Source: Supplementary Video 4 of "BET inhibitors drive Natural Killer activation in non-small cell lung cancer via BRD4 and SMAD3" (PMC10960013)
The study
The authors treat NK cells, from patients' tumours or the NK92 line, with BET inhibitors (epigenetic drugs, here OTX015), co-culture them with lung cancer cells, and test what the drugs do to NK behaviour and tumour growth.

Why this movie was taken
It is part of the work checking NK92 as a model NK line. Unstained 3D spheroids of human NCI-H1299 lung cancer cells (grey, brightfield) are co-cultured with NK92 cells carrying a red live-cell dye. Left panel: vehicle (DMSO). Right panel: OTX015. By the general methods, NK cells were treated for 24 h before and also during co-culture (usually 1 µM), and about 500 were added per well with IL-2 and IL-15. Incucyte live imaging, 4x, scale bar 700 µm. No clock is printed; frame interval and duration are not stated.

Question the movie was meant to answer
How do the NK92 cells and the tumour spheroid behave over time together, and does this differ between vehicle and OTX015?

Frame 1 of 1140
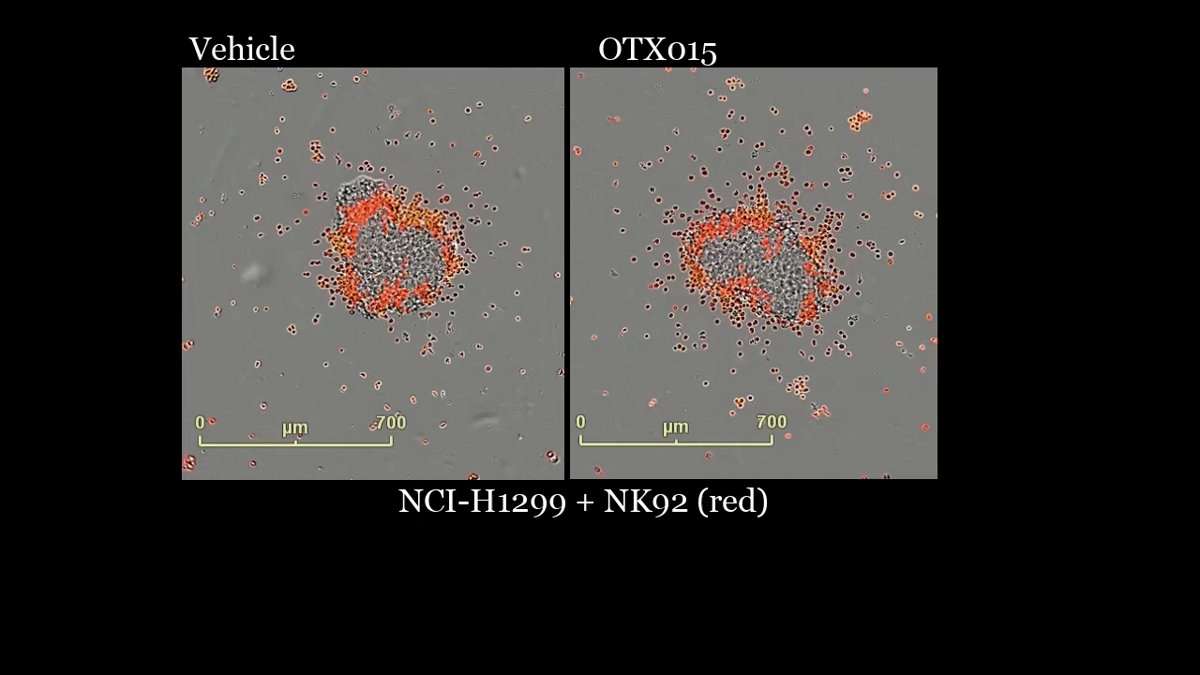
Two human cell populations share each well: a compact spheroid of unlabelled NCI-H1299 lung carcinoma cells, and dye-loaded NK92 lymphocytes kept alive and primed by IL-2 and IL-15. NK92 cells normally crawl onto a target, adhere through integrins such as LFA-1, weigh activating against inhibitory receptor signals, and, if activation wins, release perforin and granzymes into the synapse. In a spheroid they must also penetrate packed tumour cells. OTX015 displaces BET proteins such as BRD4 from acetylated chromatin and so resets transcription. The comparison asks whether this changes NK recruitment, persistence or killing, although the drug also reaches the tumour cells directly.

Contact is already established in both wells. NK92 cells form a dense, patchy collar around each spheroid, with single cells and small clusters scattered beyond, while most of the tumour core remains unlabelled and cohesive. Settling down a curved well floor could have gathered them as readily as migration, and this projection cannot separate cells lying on the spheroid from cells inside it. The vehicle spheroid has a largely unlabelled lobe outside the collar; the treated one is more elongated, with perhaps more loose NK cells nearby. These are starting differences, not yet drug effects, and the dye reports NK location, not killing.

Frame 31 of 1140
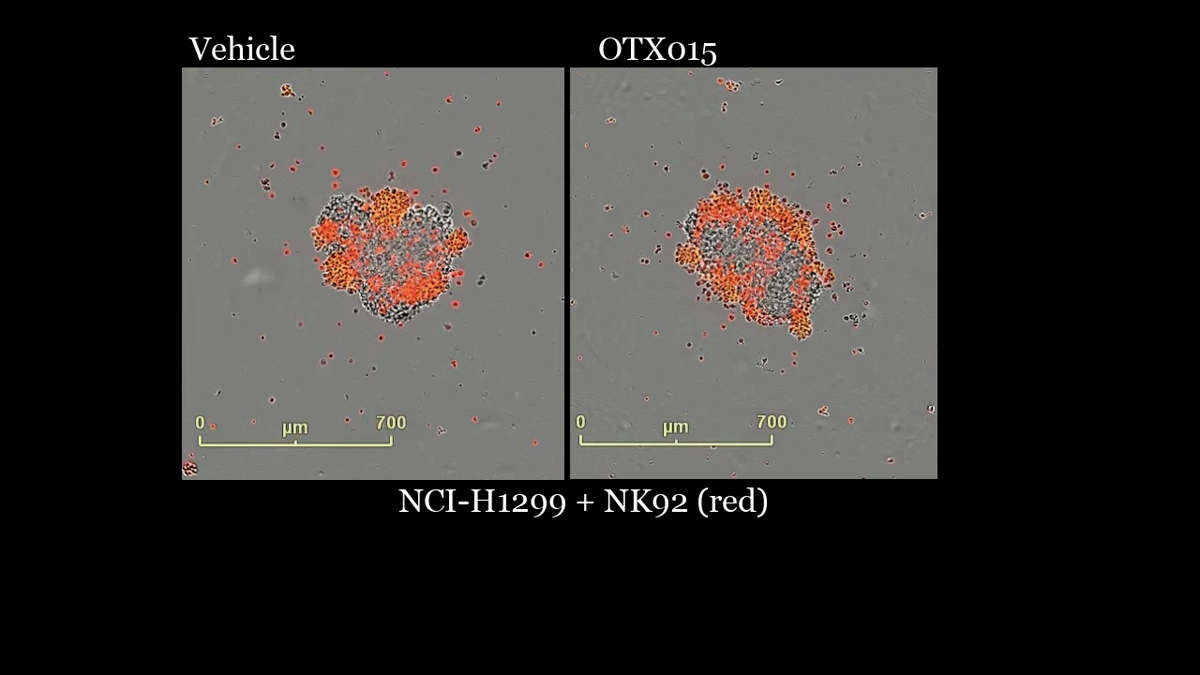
The NK92 cells have moved from loose surrounding to close attachment. In both wells the halo of single cells has thinned sharply, and labelled cells now lie across the previously bare tumour core. Moving from collar to core is hard to explain by settling alone, so it favours active crawling and adhesion, although cells on the surface and cells inside still look alike here.

In the vehicle well, NK92 cells have also gathered into compact, rounded clumps separated by tumour edge with little label. NK92 is known to grow in aggregates, so NK–NK adhesion, probably through LFA-1 and ICAM-1, may be competing with tumour contact. Treated NK cells form clumps too, but keep a more continuous rim. That contrast is only suggestive with one spheroid each.

Neither tumour has clearly shrunk or broken up. A swollen, clear vesicle at the vehicle spheroid's edge could be a dying cell, but the bulk tumour remains cohesive, so engagement has so far outpaced any visible destruction.

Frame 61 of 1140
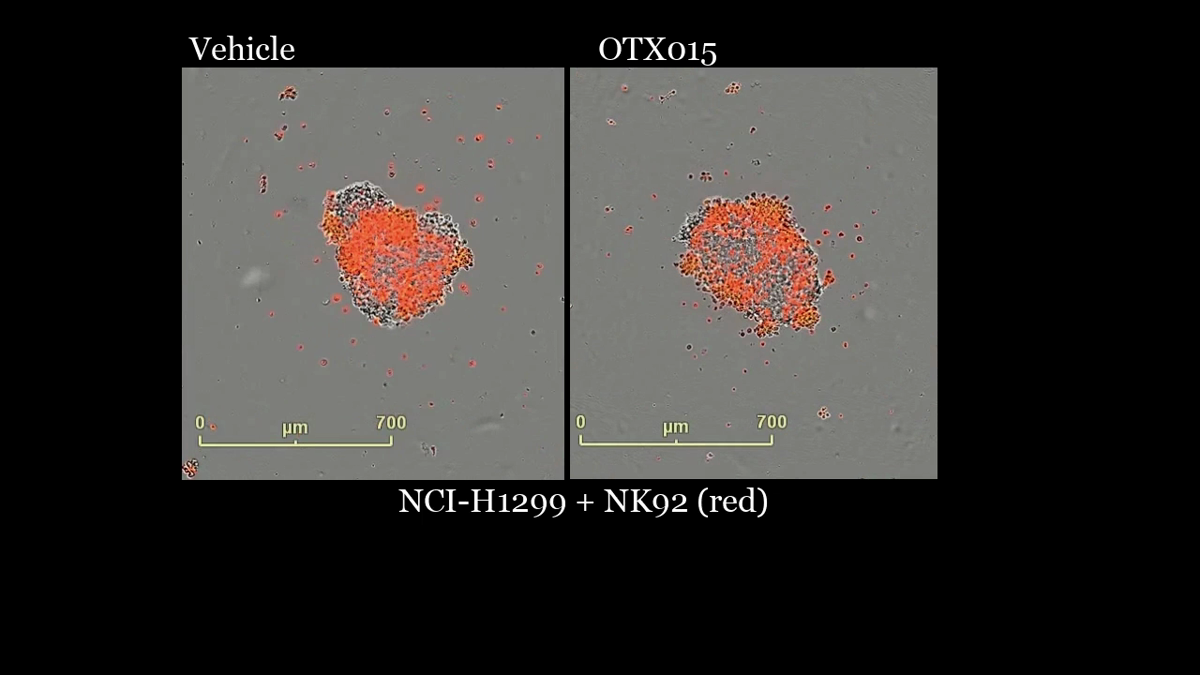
The NK92 cells are moving from clumps at the tumour edge into a broad mass over the spheroid itself. In the vehicle well, two of the large rounded clumps have flattened and merged into nearly confluent label across the core, leaving bare tumour lobes at the margin. This weakens my earlier idea that NK–NK adhesion holds these cells away from the tumour: the clumps seem able to spread onto it as groups. Active crawling and spreading is likely, but the vehicle spheroid has also changed outline, so rolling or compaction could carry clumps over the core. Penetration remains unproven.

The OTX015-treated NK cells keep a rim and gain some core coverage, but more tumour stays visible between them, so the vehicle well now has the more continuous label.

Both tumours remain cohesive. The vehicle's clear vesicle is gone, perhaps ruptured or displaced, but that alone is not evidence of killing, and neither well yet shows a drug advantage.

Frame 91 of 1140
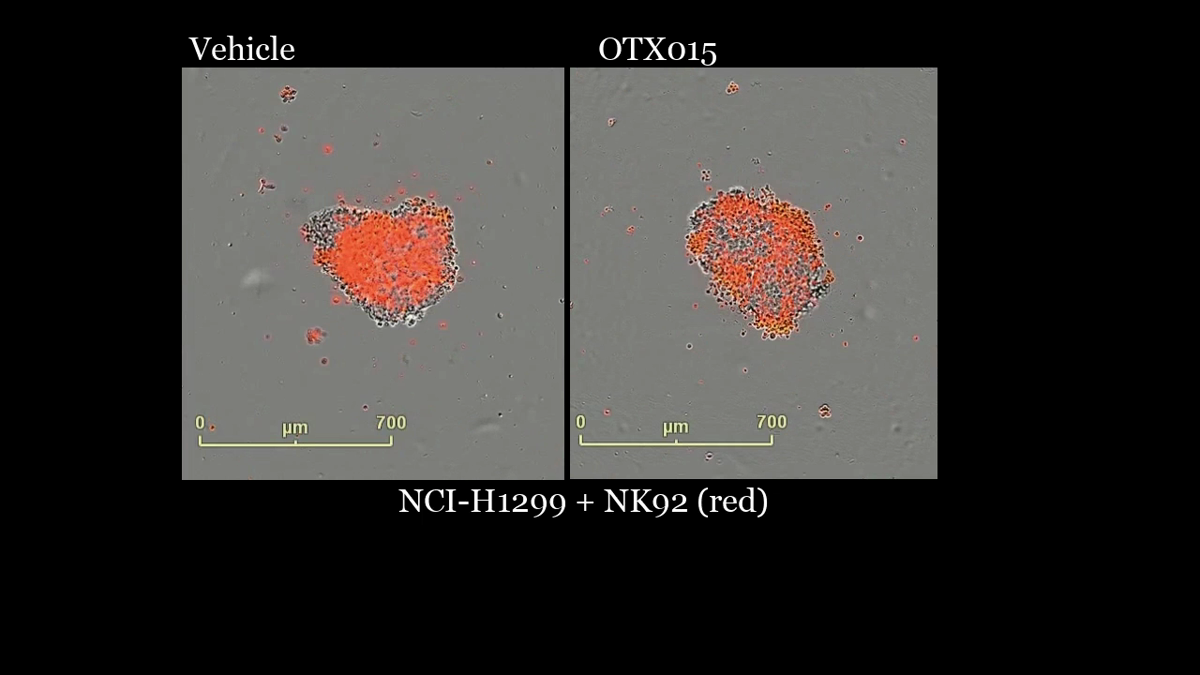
The NK92 cells are consolidating on the tumours while the pool of free cells keeps shrinking. Scattered single cells are sparser around both spheroids, consistent with continued capture by adhesion, although some have also joined each other, as in a new small cluster beside the vehicle tumour.

The vehicle spheroid also turns counterclockwise by about 30° as one joined body, carrying its two bare lobes with it. Part of the change in where label lies is therefore tumour rotation, not NK crawling. Real spreading remains, because label rises from about four fifths of the core to nearly all of it and reaches one formerly bare lobe, whereas the other lobe and the lower margin stay largely unlabelled. Out-of-focus dye could also fill small gaps, so the smooth coverage does not prove infiltration.

The OTX015-treated NK cells have drawn their separate rim clumps into a smoother covering, with one clump left at the lower pole. Their core label grows to about 60% and remains interrupted by tumour cells, keeping the vehicle ahead in coverage.

Neither tumour has clearly lost area. Rounded unlabelled cells at the vehicle margin could be loosening or dying, but no marker tells us which.

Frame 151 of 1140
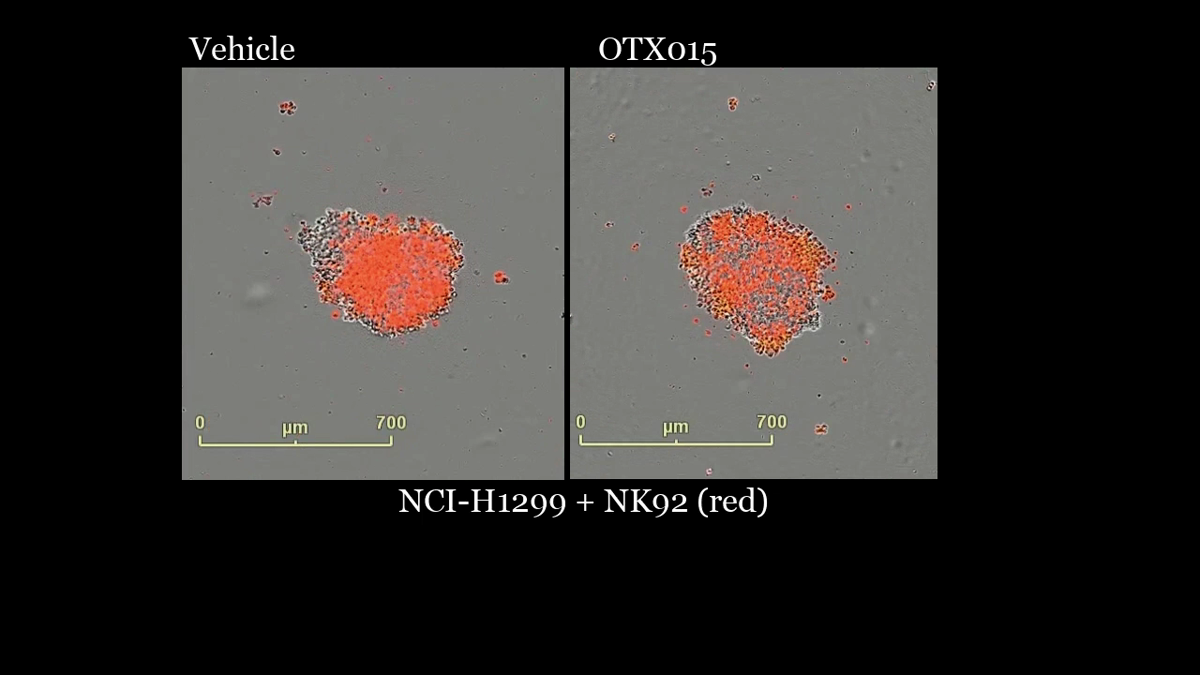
The NK92 cells are now mostly redistributing over tumours they already hold, since few free cells are left to recruit. In the vehicle well, the core was already covered, so the change is at the edge: the labelled mass has spread over most of the formerly bare lower margin and the tumour's notch has filled, leaving a smoother outline. Crawling NK cells could do this, as could tumour cells rearranging through their own adhesion and contractility, or some rotation. The one large unlabelled lobe persists and looks loosely packed, so NK coverage remains polarised. Whether that lobe is less adhesive to NK cells or simply not yet reached is unknown.

The OTX015-treated NK cells gain ground on the core instead, from about 60% to 70% labelled, though still as a mosaic with tumour cells. The clump at the lower pole remains, and more rounded, partly labelled cells protrude from one flank. These could be NK cells attaching or the tumour edge loosening.

Both spheroids are about 5% larger in outline rather than smaller, so sustained contact has still not become visible destruction. Denser vehicle coverage should not be read as stronger killing.

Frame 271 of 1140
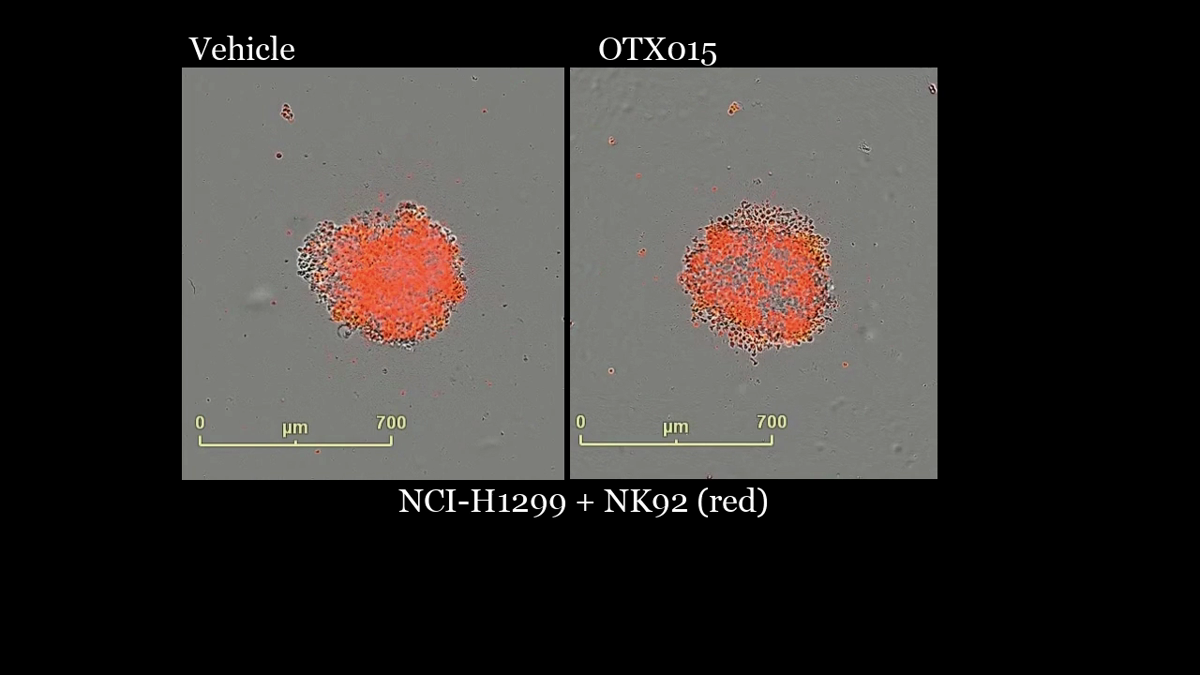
The two cell populations are becoming more intermixed, and the treated tumour is rounding up while its margin loosens. In the OTX015 well, the elongated spheroid has become nearly circular and the persistent NK92 clump at its lower pole has merged into the outline. Aggregate rounding through adhesion and contractility is likely. The body also turns by roughly 20° in its last step as a joined unit, which shifts the clumps but cannot by itself make the outline rounder. Its upper and lower borders now carry a fringe of separate, rounded, mostly weakly labelled cells. These may be tumour cells losing cohesion under NK attack or direct drug effect, or NK cells with little dye; no death marker distinguishes them.

In the vehicle well, NK label reaches the base of the large bare lobe, which has narrowed. This favours delayed access over a fixed refusal of NK adhesion. Vehicle core label stays above 90% while the treated core approaches 80%, so the coverage difference has narrowed from the treated side.

Both aggregates have enlarged, by about 14% in vehicle and 10% with OTX015, so proliferation or spreading outweighs any loss. The treated fringe hints at damage, but must persist to count as a response.

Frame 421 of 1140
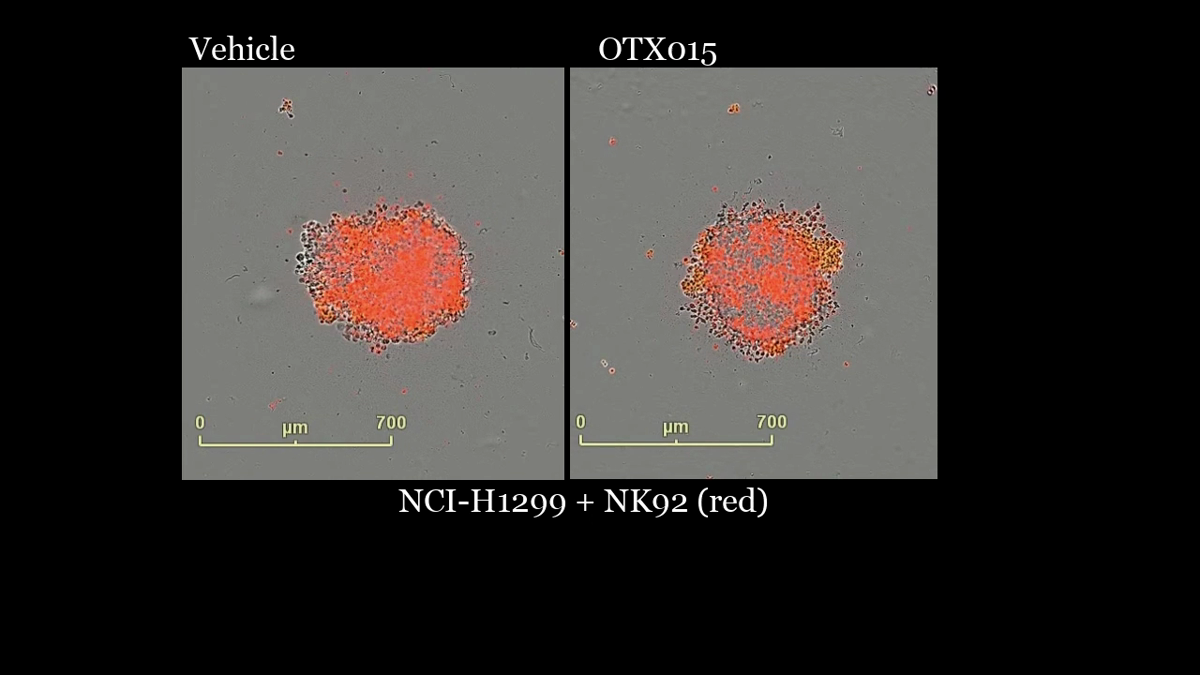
The OTX015-treated co-culture is separating into a round, compact body and a looser cellular margin. Its fringe has persisted and spread along the lower flanks, meeting the test I set earlier, but persistence alone does not identify the cells. They could be tumour cells losing cohesion, or NK92 daughters whose dye has been diluted by division under IL-2.

Treated NK92 cells also form granular, moderately labelled clumps that bulge from opposite sides. Late in the interval the labelled body turns clockwise by about 30° over two steps, and the lower clumps move with it, so rotation rather than migration carries them along the edge. The upper-flank clump swells yet nearly holds its place, so that cluster moves independently of the body, by local NK gathering, growth or slippage. The labelled body changes shape but keeps its area.

In the vehicle well, a brief notch beside the bare lobe refilled and NK label advanced around the lobe's base, further supporting delayed access. Its margin is loosening too, though less extensively, so the difference is one of degree. Both aggregates are about 10% larger, and killing remains unproven in both.

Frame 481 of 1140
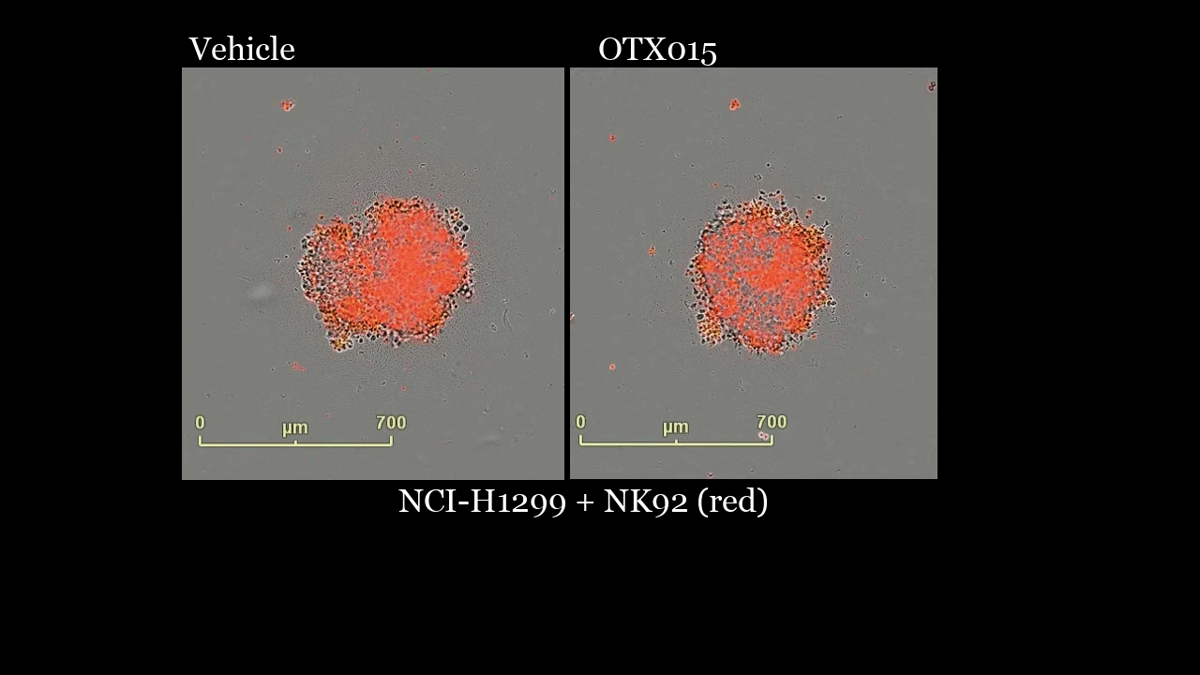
The vehicle co-culture is dividing again into two lobes, while the OTX015-treated one is drawing in its margin. In the vehicle well, the notch beside the formerly bare lobe reopens and deepens, so the earlier filling was not stable fusion; the lobes probably stay weakly joined. NK92 label now caps the lobe's upper shoulder and runs beneath it, leaving its centre and outer edge mostly unlabelled, so NK access widens around the lobe. NK cells could be loosening the junction, but uneven contractility, growth or a tilt would also expose it. The vehicle outline still gains about 7%.

The treated body first turns back counterclockwise by roughly 16–20°, reversing much of its last turn and carrying the two bulging NK clumps with it. They then flatten partly into the rim, the upper one as a band and the other as a smaller clump at the lower flank, so they persist rather than dispersing. The loose fringe has thinned along the lower flanks, which weakens my reading of it as accumulating damage. Few extra cells appear beyond it, so re-adhesion or breakdown is likelier than wandering away. The outline shrinks by about 7% while the labelled body does not, so this is margin tightening, and tumour loss remains unproven in both.

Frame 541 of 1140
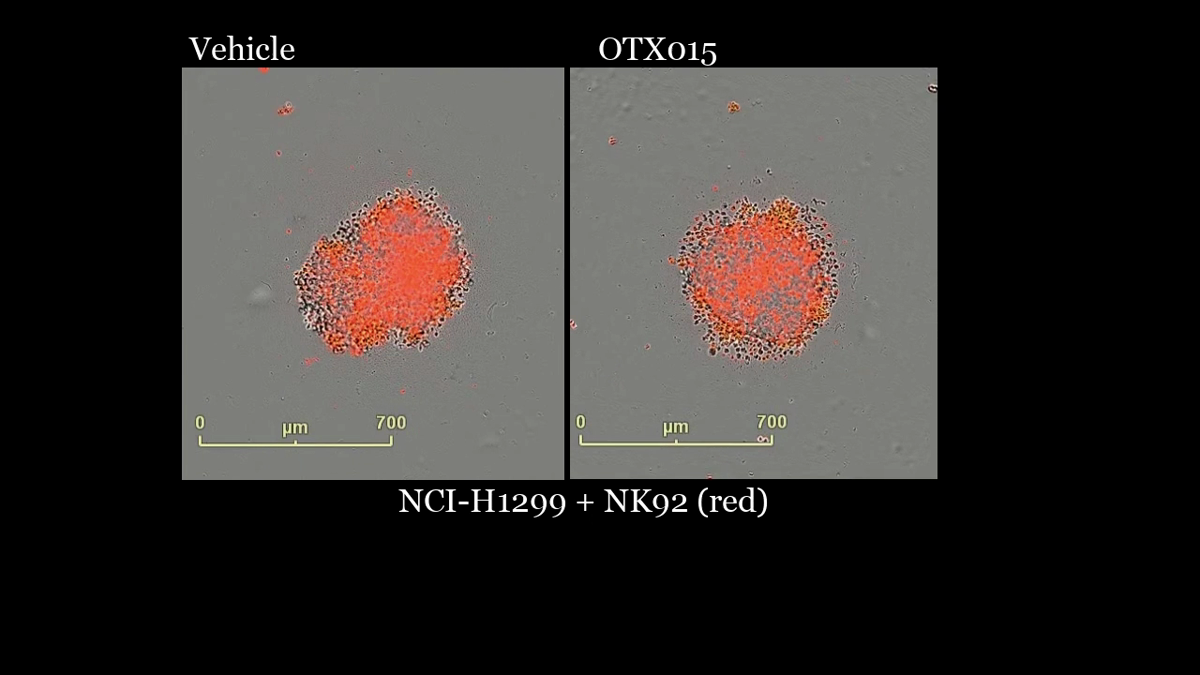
The OTX015-treated co-culture is loosening at its edge again, while the vehicle lobes are rearranging rather than separating. In the treated well, a broad fringe of rounded, mostly weakly labelled cells now nearly encircles the compact body and widens the whole aggregate by about 15% in area. The tightening I described last time was therefore temporary. A slight focus change sharpens these cells but does not explain their greater spread. Renewed loss of tumour-cell cohesion, through NK attack or the drug itself, and outgrowth of dye-diluted NK92 cells both remain possible. The treated NK cells also gather in clumps on the upper and lower rim.

In the vehicle well, the whole body turns counterclockwise by about 10° late in the interval. The upper notch refills with mostly unlabelled cells as a new cleft opens below, and rotation alone would move a notch without filling it, so the loosely joined lobes have also shifted or tilted. NK label extends further across the formerly bare lobe, sparing its outer edge. The vehicle margin loosens too, but less completely. Neither core has clearly broken down, so killing remains unproven.

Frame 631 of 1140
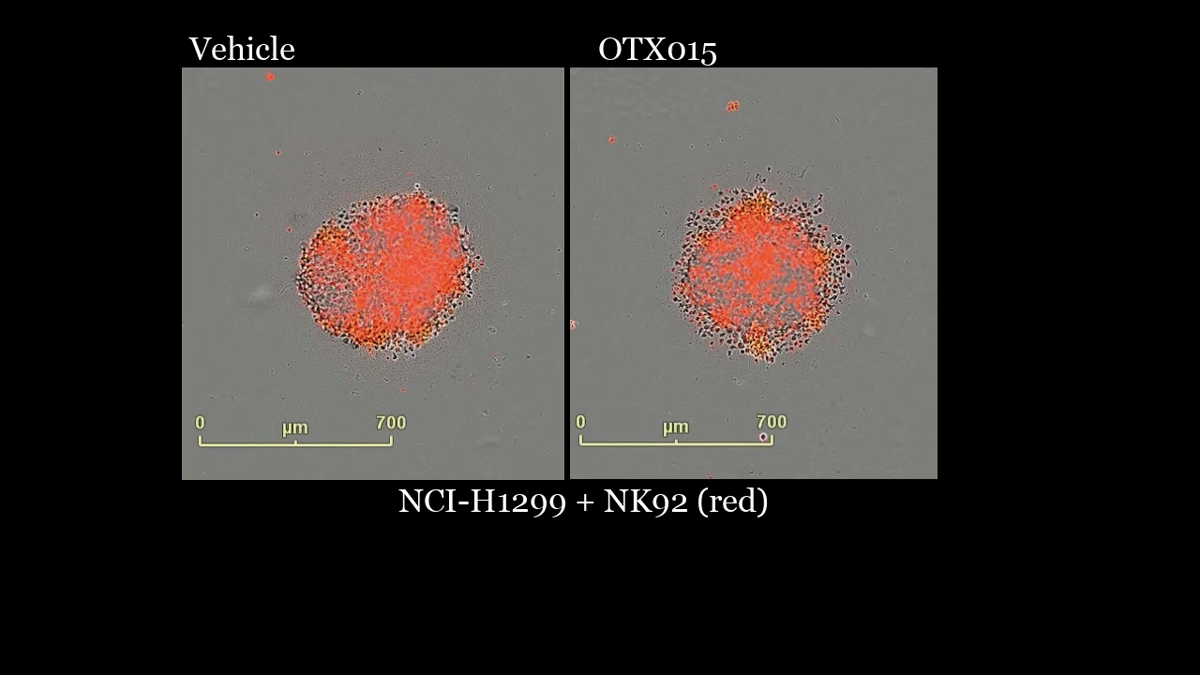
The vehicle co-culture is pulling its two lobes back into one smooth, nearly round body, with its clefts closing mostly late in the interval. Tumour cohesion and contractility probably drive this, although a tilt could hide the clefts. NK92 label lines the lower margin more continuously and clusters on the shoulder of the formerly bare lobe, whose outer edge remains mostly unlabelled. Refusion suggests NK contact has not destroyed the junction. Total NK-labelled area still rises slightly, so the tumour texture showing through the core reflects NK spreading rather than NK loss.

The OTX015-treated body turns counterclockwise by about 30° over the last two steps, and its upper, flank and lower NK clumps travel together in that sense. The lower clump's move toward the pole is therefore mainly rotation, not migration, and the turn shows that clumps and tumour are mechanically joined. The loose fringe persists and reaches slightly farther out above and along one flank, adding about 9% to the outline. This makes sustained loosening or outgrowth likelier than another brief fluctuation, but its cells remain unidentified. The compact body persists, so the contrast is now mainly in margin cohesion, with no proven tumour loss in either well.

